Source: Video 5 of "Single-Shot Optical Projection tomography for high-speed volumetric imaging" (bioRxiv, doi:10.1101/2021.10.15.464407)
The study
The authors build an optical projection tomography system that records 8 projection views at once on 4 cameras, without rotating the sample to collect views, and test it on moving samples.

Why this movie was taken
It tests the system on a live, unanaesthetised animal. It shows the tail of a 4 days post fertilisation wild-type zebrafish embryo in a water-filled mounting tube (1 mm inner diameter in the caption; 0.8 mm in the text on the same acquisition). The tube was rotated during filming, so movement may come from the tube as well as the fish. There is no fluorescent label: contrast is absorption of transmitted white light, largely from natural pigmentation, inverted so that brighter means more absorbing. Each frame is a single-panel 3D render computed from the 8 views; some reconstruction artefact may remain. Colour gives depth, from red (0 µm) through magenta, purple and blue to teal-green (1300 µm). Volumes are 16 ms apart (62.5 per second); the clock is in ms, from 0 to 3136. Scale bar 100 µm.

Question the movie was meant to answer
How do the position, depth and shape of the tail change over time in the reconstructed volume?

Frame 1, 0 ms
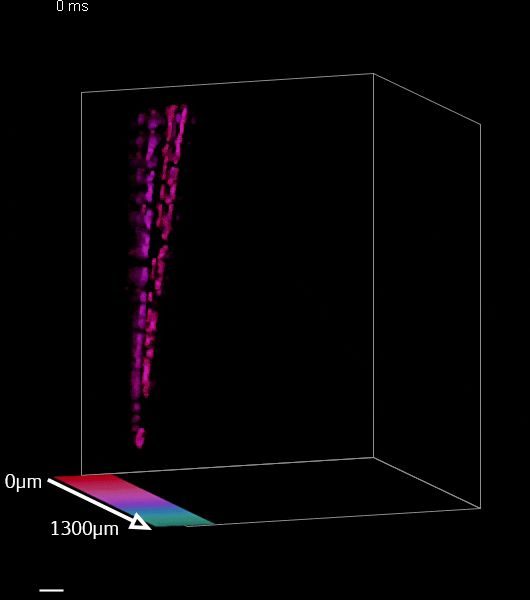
The tail of a 4-day zebrafish larva is a swimming organ: segmented muscle blocks flank a stiff but flexible notochord, with the spinal cord above it and a thin fin fold around the edge. In other work on larvae, spinal circuits alternate contraction between left and right to send bends tailward, while startle circuits drive one side almost at once into a C-bend within roughly 10 ms. This fish is unanaesthetised, so those circuits should be available. At 16 ms per volume, the recording can follow posture and slower turns, but will sample fast tail beats sparsely.

Muscle and notochord are nearly transparent, so the tail is outlined mostly by melanin-filled melanophores. They form two main broken rows that converge toward the tip, probably the dorsal and ventral larval stripes; the gaps may be unpigmented skin or weak absorption lost in reconstruction. A separate pigment cluster marks the tail's far end.

The tail is now extended and nearly straight, with no strong bend, and lies toward the shallow side of the volume. One row sits somewhat deeper than the other, so the body is rolled relative to the depth axis. A single volume cannot show whether the muscles are resting or passing through a straight phase of movement. Later, rigid turning could come from the rotating tube, whereas a changing curvature would implicate the fish's muscles.

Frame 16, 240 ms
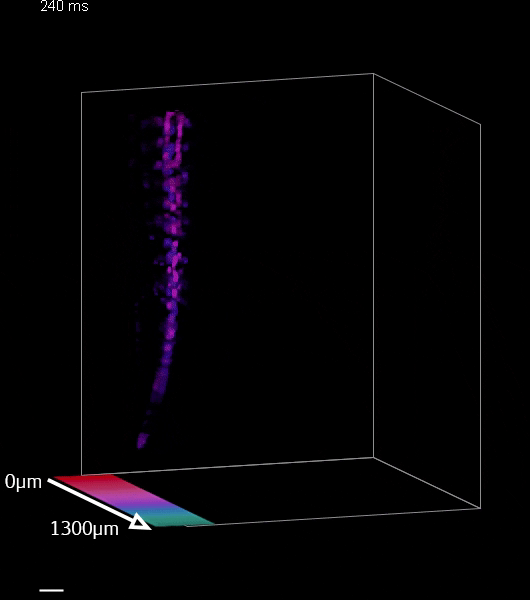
The fish starts to swim, its left and right muscle blocks contracting in alternation and beating the tail from side to side. The tail is nearly straight at 0 and 16 ms, the bends grow from about 32 ms, and the caudal third then curves one way at 80, 128, 176 and 224 ms and the opposite way at 96, 144, 192 and 240 ms. Neighbouring volumes can therefore show opposite bends, and the beat lasts about 45 ms, roughly 22 per second, inside the 20–40 per second reported for larvae of this age (PMC7029186).

The swing is largest near the tip and comes later there than further forward, with about four-fifths of a wavelength along the imaged tail. That is the tailward wave expected when spinal circuits fire segments in head-to-tail order. With three volumes per beat a rate near 40 per second could look the same, but the wave would then have to run toward the head, which is unlikely in swimming.

Meanwhile the whole tail shifts deeper and its pigment rows come to overlap, as if rolling. Tube rotation could do this, since it would carry and turn the body smoothly, but it cannot reverse a bend within 16 ms. The fainter melanophores probably reflect pose and reconstruction, since pigment granules redistribute over minutes.

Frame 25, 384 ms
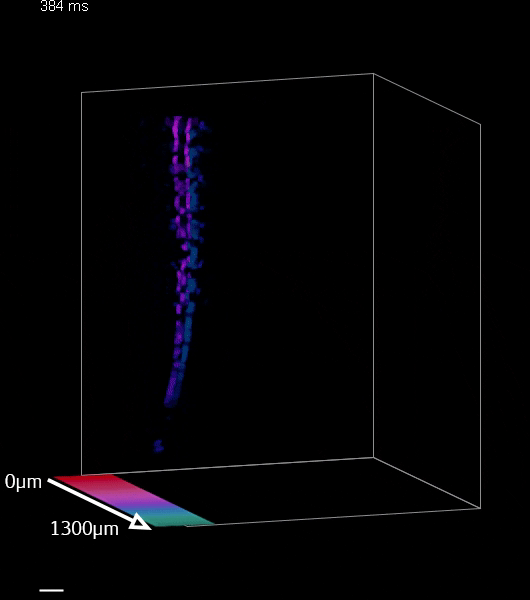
The tail is beating strongly and regularly, with left and right muscle blocks still contracting in alternation. The caudal third curves one way at 240, 288, 336 and 384 ms and the other way at 256, 304 and 352 ms, while at 272, 320 and 368 ms the mid-tail is displaced and the tip curves back. Each posture returns every third volume, so the beat lasts about 48 ms, roughly 21 per second, slightly slower than at the start of the bout.

The intermediate posture is an S-shape, as expected if segments fire in head-to-tail sequence and the bend travels along the notochord; in other larvae, spinal neurons that link one side of the trunk to the opposite side of the tail help to produce this form (PMC8921517). The bend again reaches the tail's end later than its front.

More gradually, a deeper melanophore row emerges beside the shallow ones until they are clearly separate at 384 ms, with the shallow pigment itself paired, perhaps the two sides of one stripe. This steady roll fits tube rotation, although the fish could contribute; rigid rotation cannot produce the reversing curvature.

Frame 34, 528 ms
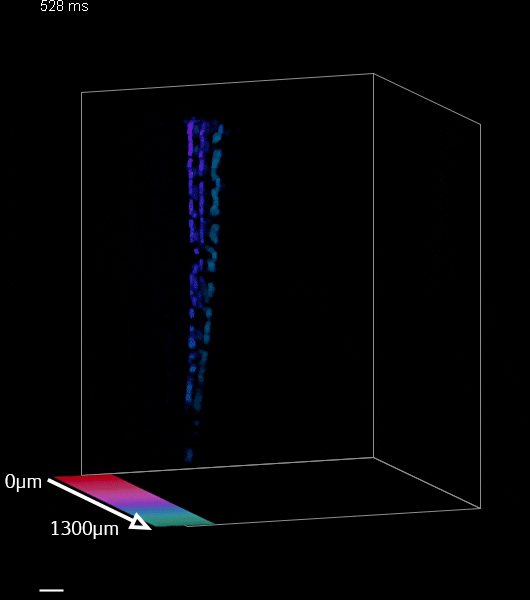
The tail keeps swimming, with left and right muscle blocks still driving alternating bends as the fish is carried along. The posture of 384 ms returns at 432 and 480 ms, and the S-shape with a trailing tip at 416 ms returns at 464 and 512 ms, so the beat stays near 48 ms, roughly 21 per second. The interval to the next swing, at about 530 ms, is slightly longer, and at 528 ms the tail is only gently curved; the beat may be weakening, though a passage through midline would look similar. The trailing tip again fits a bend travelling tailward.

More slowly, the whole tail moves deeper and its deep melanophore row separates further, consistent with tube rotation carrying and rolling the fish. The shallow pigment now resolves anteriorly into two parallel rows that converge towards the tip, supporting the idea of one stripe's left and right sides. Bending across that pair fits lateral flexion by side-to-side muscle contraction.

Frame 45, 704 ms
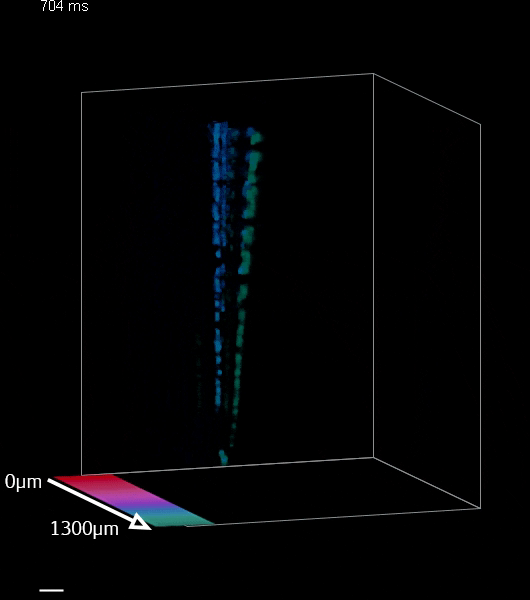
The swimming bout winds down and stops, so the left and right muscle blocks are probably no longer being driven in alternation. The beats shrink and lengthen to about 55 ms, with weak sideways swings near 590 and 640 ms, and after that the tail stays almost straight to 704 ms. Mid-tail swing falls from roughly 40 µm either side of midline during full swimming to only a few micrometres. As spinal drive fades, fewer motor neurons probably fire on each side, while the springy notochord and passive muscle return the tail to midline and water damps it. The bout lasted about 0.6 s, close to the bouts of hundreds of milliseconds that appear at 4–5 days (PMC7029186).

The straight tail still moves deeper and sideways without slowing, while its deep melanophore row separates further and the shallow pair narrows. Continued roll and carriage without beating strengthens the case for tube rotation.

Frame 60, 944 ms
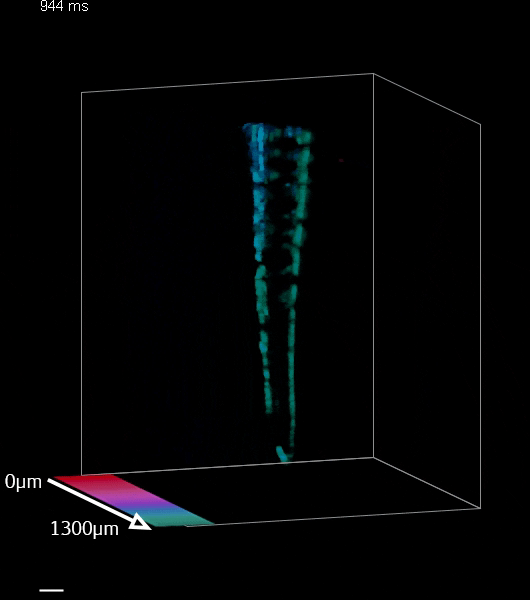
The tail rests until about 880 ms while the tube probably rolls and carries it, and then the fish starts a second bout. No alternating bend appears from 704 to about 880 ms. From about 896 ms the caudal half begins to swing: by 912 ms it is bowed, by 928 ms it has swung the other way, and by 944 ms it has moved back again. A turning tube would not reverse the bend in this way, so left and right muscle blocks are probably being driven in alternation again, after a pause of about a quarter of a second.

Throughout, both melanophore rows keep their order as the gap between them widens steadily, which fits rotation turning the fish toward a side view, with probable dorsal and ventral stripes on opposite edges. In this view left-right bends lie mostly along depth, so the visible swing is probably only part of each beat.

Smaller pigment patches emerge in the unpigmented flank between the rows, spaced roughly like muscle segments. They may be flank melanophores that the roll has uncovered, although blood in segmental vessels or residual artefact could contribute; new pigment would not form this fast.

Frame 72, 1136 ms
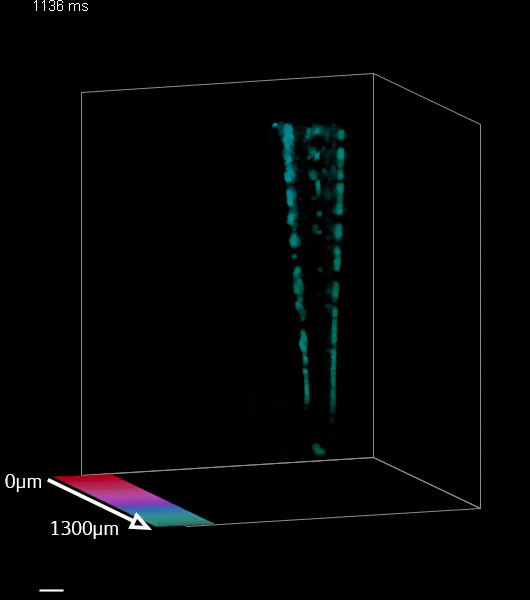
The fish is swimming again, its left and right muscle blocks flexing the tail in a regular rhythm. The caudal third curves the same way at 960, 1008, 1056 and 1104 ms and is straighter between these times, so the beat lasts about 48 ms, roughly 21 per second, as in the first bout. The shallower stripe's anterior part moves shallower at 1104 ms and back deeper by 1120, which steady tube rotation would not do. Bending reaches the caudal part after the anterior part, the order expected if spinal drive passes tailward. With the fish nearly side-on, lateral bends run mostly along depth, so the visible curve is probably their oblique component.

The roll continues: the shallower stripe's paired lines narrow as its left and right sides apparently align. The flank patches become discrete spots, loosely lined up lengthwise between the stripes. This favours melanophores of the lateral stripe, which in larvae follows the horizontal myoseptum, over segmental vessels, which would cross the flank.

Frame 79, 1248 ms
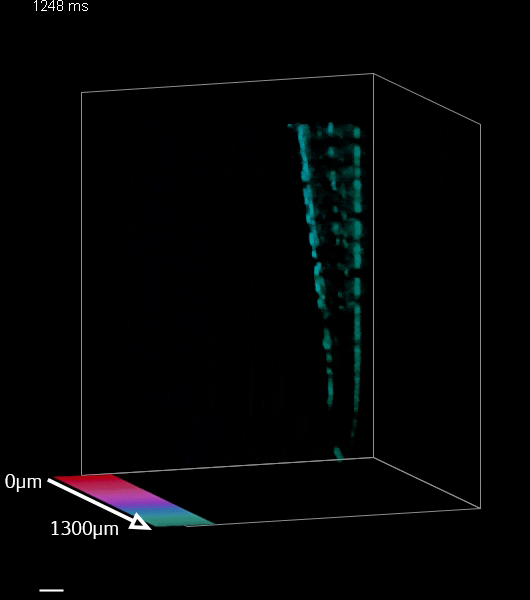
The fish keeps swimming, with left and right muscle blocks bending the tail mostly along depth now that it lies nearly side-on. The anterior part of the shallower stripe is shallow at 1152 ms, deeper at 1168, deep again at 1216 and shallow by 1232. Steady tube rotation would not reverse within one volume. Deep phases near 1124, 1173 and 1218 ms put the beat at about 48 ms, still roughly 21 per second, so spinal drive is steady. At 1152 ms the anterior tail lies shallower than the caudal third, which curves and fades; a bend along depth explains this better than whole-body displacement, although fading may partly be lost reconstruction.

Underneath, the tail drifts onward at an even pace as the tube probably turns. The flank melanophores now form two loose lengthwise lines in places, possibly the left and right lateral stripes slipping out of alignment. Faint segment-spaced patches beside the deeper stripe could be vessels or reconstruction smear, so segmental vessels are not fully excluded.

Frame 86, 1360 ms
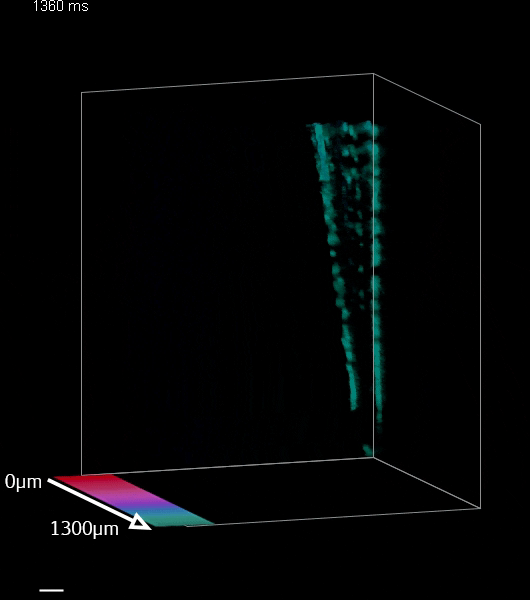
The fish is still in its second bout, its left and right muscle blocks repeatedly bending the tail along depth. The anterior shallower stripe lies shallow at 1280 ms, deeper at 1312, shallow again at 1328 and 1344, then deep by 1360, one beat of about 49 ms after the last deep phase. At 1280 and more strongly at 1328 ms the tip hooks while the anterior tail is shallow, then straightens, so different parts of the tail are bent at once. Between 1328 and 1344 ms the shallow portion extends into mid-tail, and mid-tail depth lags anterior depth from beat to beat, as expected if spinal drive passes tailward and the bend follows. The hook at the very tip may be partly passive, since that region has no trunk muscle and is bent by the water in other larvae (PMC8921517).

The tail's steady drift and roll still fit tube rotation. The flank melanophores form clearer side-by-side pairs, strengthening the case for left and right lateral stripes slipping out of register. At 1360 ms the shallower stripe also looks doubled anteriorly, as if the fish is rolling past exact side view, though a twist during the beat or reconstruction error could do the same.

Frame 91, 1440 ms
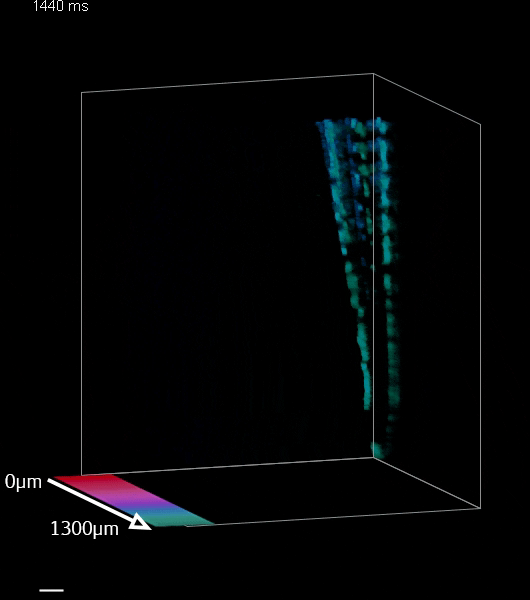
The fish is still in its second bout, and its left and right muscle blocks keep a recognisable rhythm along depth. The anterior tail moves shallower through 1376 and 1392 ms, deeper at 1408, and shallower again through 1424 and 1440 ms. With the deep phase at 1360 ms, this repeats about every 50 ms, roughly 20 per second. In each cycle the anterior tail turns shallow first and the shallow portion then spreads toward mid-tail, while the hooked tip seen at 1376 and 1424 ms is probably the last trace of the bend before. This tailward travel again favours 20 per second over an aliased rate near 42, which would require a wave running toward the head.

The flank melanophores separate into a shallower and a deeper line, strongly supporting left and right lateral stripes on opposite flanks. The shallower stripe's anterior doubling persists across beat phases, favouring roll over twist. Successive anterior excursions reach shallower while the sideways drift continues in the same direction, so the turning tube may be carrying the body along an arc past its deepest point, although stronger beats could contribute.

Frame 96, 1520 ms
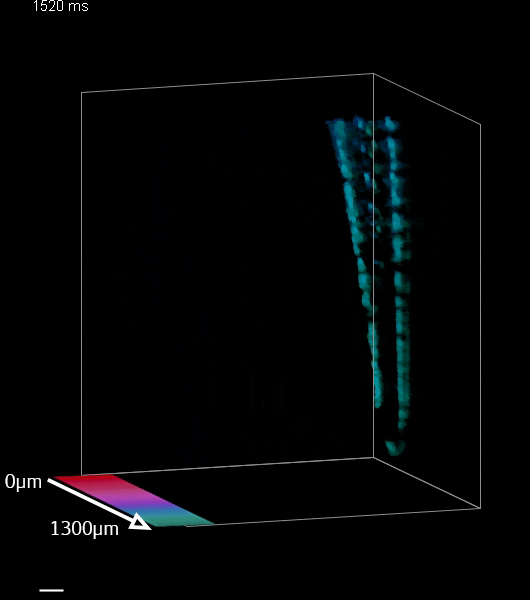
The fish is still swimming, its left and right muscle blocks repeating the same beat while the tube probably carries the body. The anterior tail is shallow with a deeper caudal part at 1440 ms, the shallow region reaches mid-tail at 1456, and most of the tail is deep by 1472. The same sequence repeats at 1488, 1504 and 1520 ms. This repetition supports a bend travelling tailward, as expected when spinal circuits fire segments in succession and the notochord springs between them. Deep phases near 1367, 1418, 1470 and 1521 ms are about 51 ms apart, so the beat is now roughly 19–20 per second, a little slower than when this bout began.

Each matching phase, including the deep one, lies shallower than one beat earlier. Stronger beats would widen the swing in both directions, so this favours passive carriage: the tail is still moving sideways in its original direction and is probably being swung along the shallowing part of its arc. The two flank melanophore lines persist at every phase, consistent with pigment on opposite flanks.

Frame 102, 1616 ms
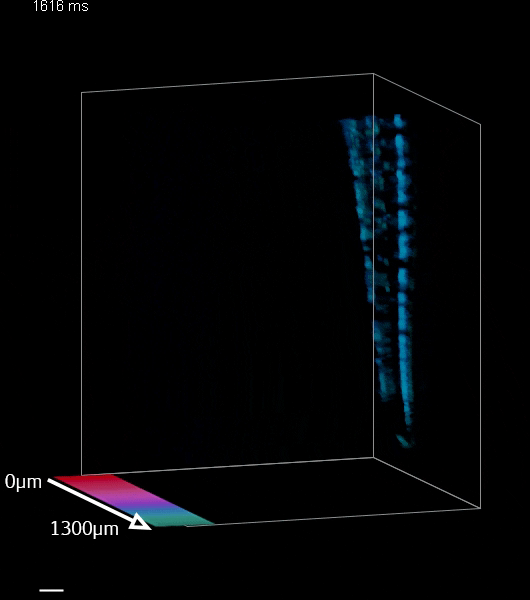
The fish keeps swimming at an almost unchanged rhythm, its left and right muscle blocks still bending the tail mainly along depth. At 1536 ms the anterior tail is shallow while the caudal part lies deep and curved; the shallow region reaches further tailward at 1552, and depth evens out by 1568. The sequence repeats at 1584, 1600 and 1616 ms. Over several beats the interval averages 51–53 ms, roughly 19 per second, with the bend still reaching caudal segments after anterior ones. Such regular phase lag fits spinal circuits that keep a steady head-to-tail delay between segments.

Each phase again lies shallower than one beat before, while the sideways drift continues but slows, as expected if the tube is still turning the fish and beginning to ease off. The stripe that had doubled anteriorly now also spreads caudally at 1616 ms, while the opposite stripe is compact and at least as shallow. That fits continued roll past side view, but the caudal spread was absent at 1568 ms, so twist or reconstruction could contribute.

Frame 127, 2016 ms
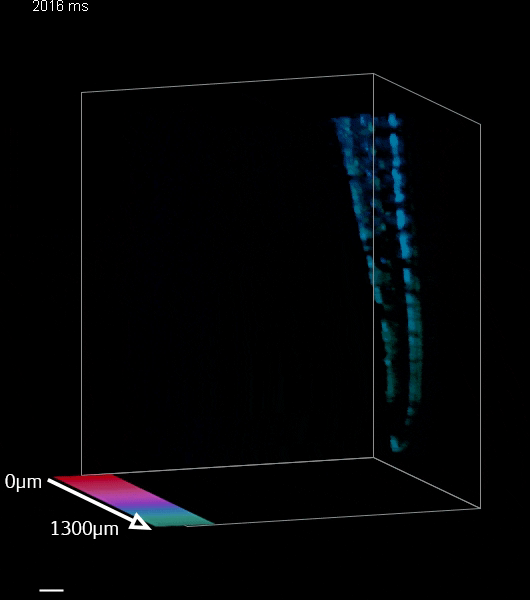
The fish swims on without a pause, its left and right muscle blocks bending the tail mainly along depth. The anterior tail turns shallow over a deep, bowed caudal half, the shallow region then spreads tailward, and the tail straightens and evens out before bowing again, cycle after cycle. The bowed posture with a hooked tip, for example, recurs at 1856, 1904, 1968 and 2016 ms. About eight beats average 53 ms, roughly 19 per second, so spinal drive is steady and slightly slower than at the start of the bout. Caudal depth lags anterior depth by about half a cycle, so the bend still travels tailward.

The tail's mean position stops shifting at about 1650–1700 ms and the stripes keep their spacing from then on, so the tube has probably stopped turning. Because the fish keeps its rhythm through that stop, the beat is clearly separate from passive carriage and does not depend on continuing rotation. A faint deeper line beside the compact stripe is probably its melanophores on the far flank, although reconstruction smear could contribute.

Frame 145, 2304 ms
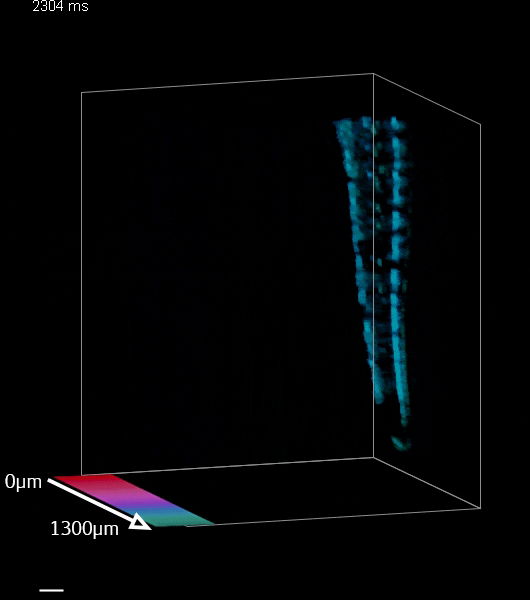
The fish is still swimming strongly, its left and right muscle blocks flexing the tail mostly along depth. The bowed posture with a deep caudal half and hooked tip returns at 2064, 2112, 2160, 2224 and 2272 ms. Between these times the shallow region spreads from the anterior tail into the caudal part and the tail straightens. The intervals are usually 48 ms and sometimes 64, as expected when a beat of about 53 ms is seen every 16 ms, so spinal drive holds near 19 per second. Mid-tail swing is at least as large as earlier in the bout and the bend still passes tailward. The even posture at 2256 and 2304 ms is therefore only one phase of the beat.

The stripes hold their place until about 2200 ms, supporting a stopped tube. By 2304 ms the whole tail has begun to move sideways, opposite to its earlier drift, so the tube may be starting to turn back. The deeper line beside the compact stripe persists through the posture changes, favouring far-side melanophores over smear.

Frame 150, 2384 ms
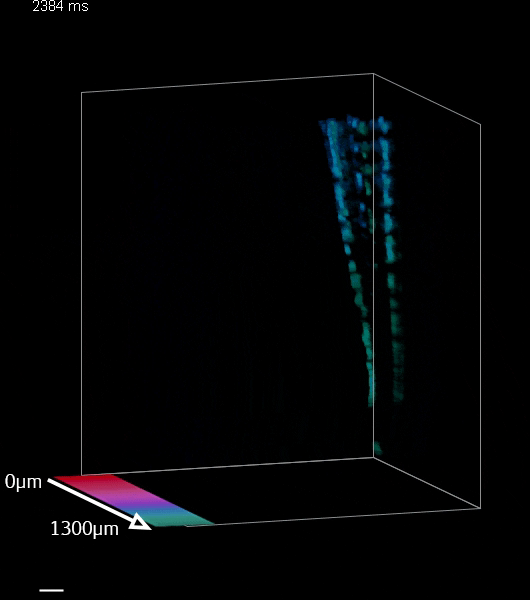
The fish is still swimming: its left and right muscle blocks keep bending the tail along depth. From the even posture at 2304 ms most of the tail swings deeper by 2320 ms while its tip hooks shallower, the anterior part is shallow with a deep caudal part at 2336, and depth evens out by 2352. The same order returns at 2368 and 2384 ms, so the beat is about 50 ms, roughly 20 per second.

The tip still lies shallow when the segments ahead of it have gone deep, as expected if spinal drive and the resulting bend travel tailward. An aliased beat of about 42 per second would require headward travel.

Each matching phase sits slightly deeper than one beat earlier, and the whole tail drifts sideways back the way it came. Both fit a tube that has reversed and is carrying the fish back along its arc, with the beat continuing through the reversal. The paired flank melanophore lines stay distinct.

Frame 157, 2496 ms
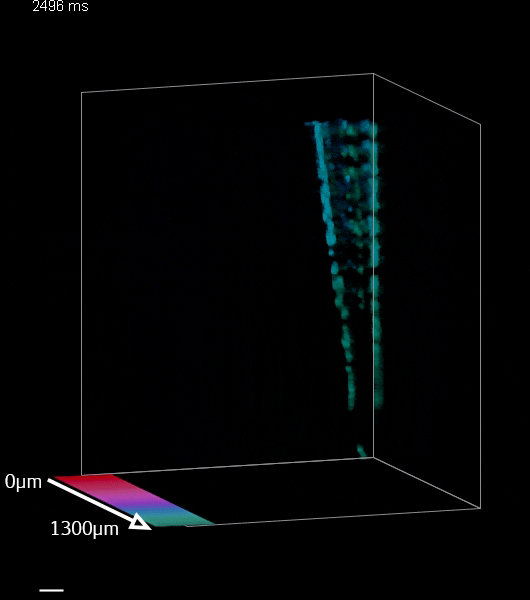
The fish is still swimming, its left and right muscle blocks bending the tail along depth at a steady rate. The anterior tail is shallow at 2384 ms, the shallow region spans mid and caudal tail at 2400, and nearly all of it is deep at 2416. The anterior part is shallow again at 2432 and the tail deep at 2464. At 2480 ms only the anterior part of one stripe has risen, and the shallow region spreads further by 2496. Deep phases near 2367, 2419 and 2472 ms are about 52 ms apart, roughly 19 per second, and a beat of that length naturally looks one volume late now and then, so there is no sign of failing spinal drive.

Meanwhile the whole tail drifts steadily sideways through every phase, back along its earlier path, supporting tube rotation in reverse. One stripe's doubled anterior lines merge by 2496, its opposite becomes relatively deeper, and flank melanophores spread across between them. That fits roll bringing the first stripe's two sides into line, though the beat's twist could contribute.

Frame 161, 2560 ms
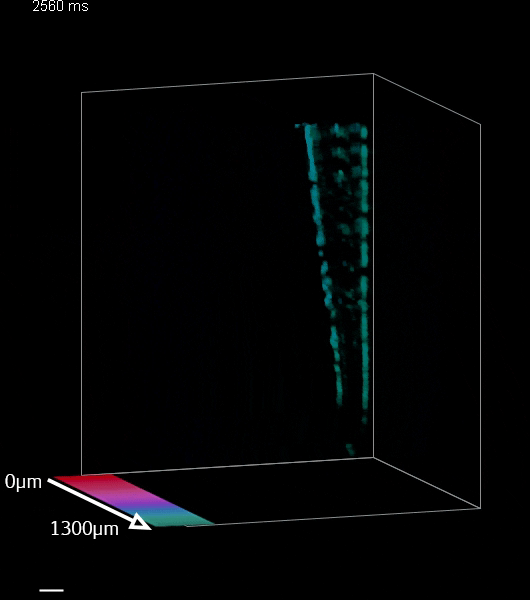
The fish is still swimming, its left and right muscle blocks holding the same rhythm. The anterior tail is shallow at 2496 ms and most of it has swung deep by 2512. Depth begins to recover at 2528, and the anterior tail is shallow again over a deeper caudal part at 2544, moving deeper again by 2560. This keeps the beat near 53 ms, roughly 19 per second.

The swing in depth looks smaller than before, with the flank melanophores barely rising. Weaker motor neuron recruitment could cause this. However, the tube is carrying the body deeper, where the depth scale changes little, and volumes 16 ms apart can miss the extremes of a beat, so a real loss of strength is uncertain.

The sideways drift continues through every phase, consistent with reversed tube rotation. The stripe that had a fuzzy, partly doubled edge becomes one compact line by 2544–2560 ms, probably as its two sides come into register, although reconstruction blur could contribute.

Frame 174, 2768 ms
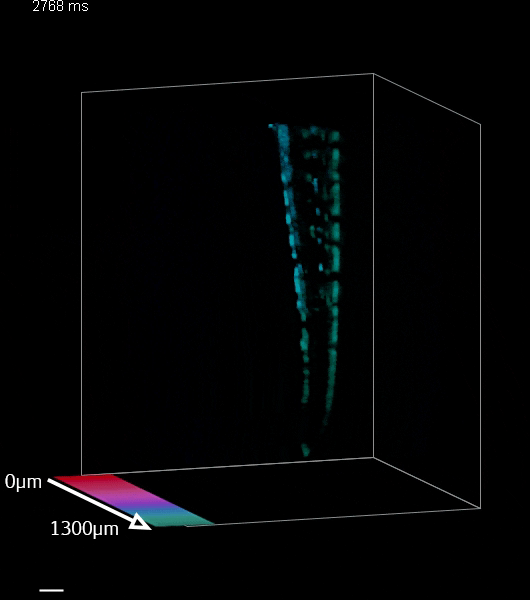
The fish is still swimming and its beat is large again: left and right muscle blocks swing the anterior tail well shallower than the caudal part. The anterior tail is shallow over a deep caudal part at 2592 ms, most of it is deep at 2624, and by 2656 the shallow region reaches mid-tail. A similar sequence returns through 2704, 2736 and 2768 ms. Deep phases near 2577, 2629, 2681 and 2733 ms are about 52 ms apart, so the rate is unchanged at roughly 19 per second, and depth still changes later toward the tail, as expected of a tailward wave. Whatever reduced the swing before 2560 ms was therefore brief, or lay in how it was sampled.

The whole tail drifts sideways by roughly 100 µm through all beat phases, fitting reversed tube rotation, and the drift has nearly stopped by 2768 ms. One flank melanophore line becomes distinctly shallower than the other by 2704–2768 ms, while one main stripe lies deeper than its opposite, whose edge is doubling again. Roll explains all three, although twist during the beat may add to them.

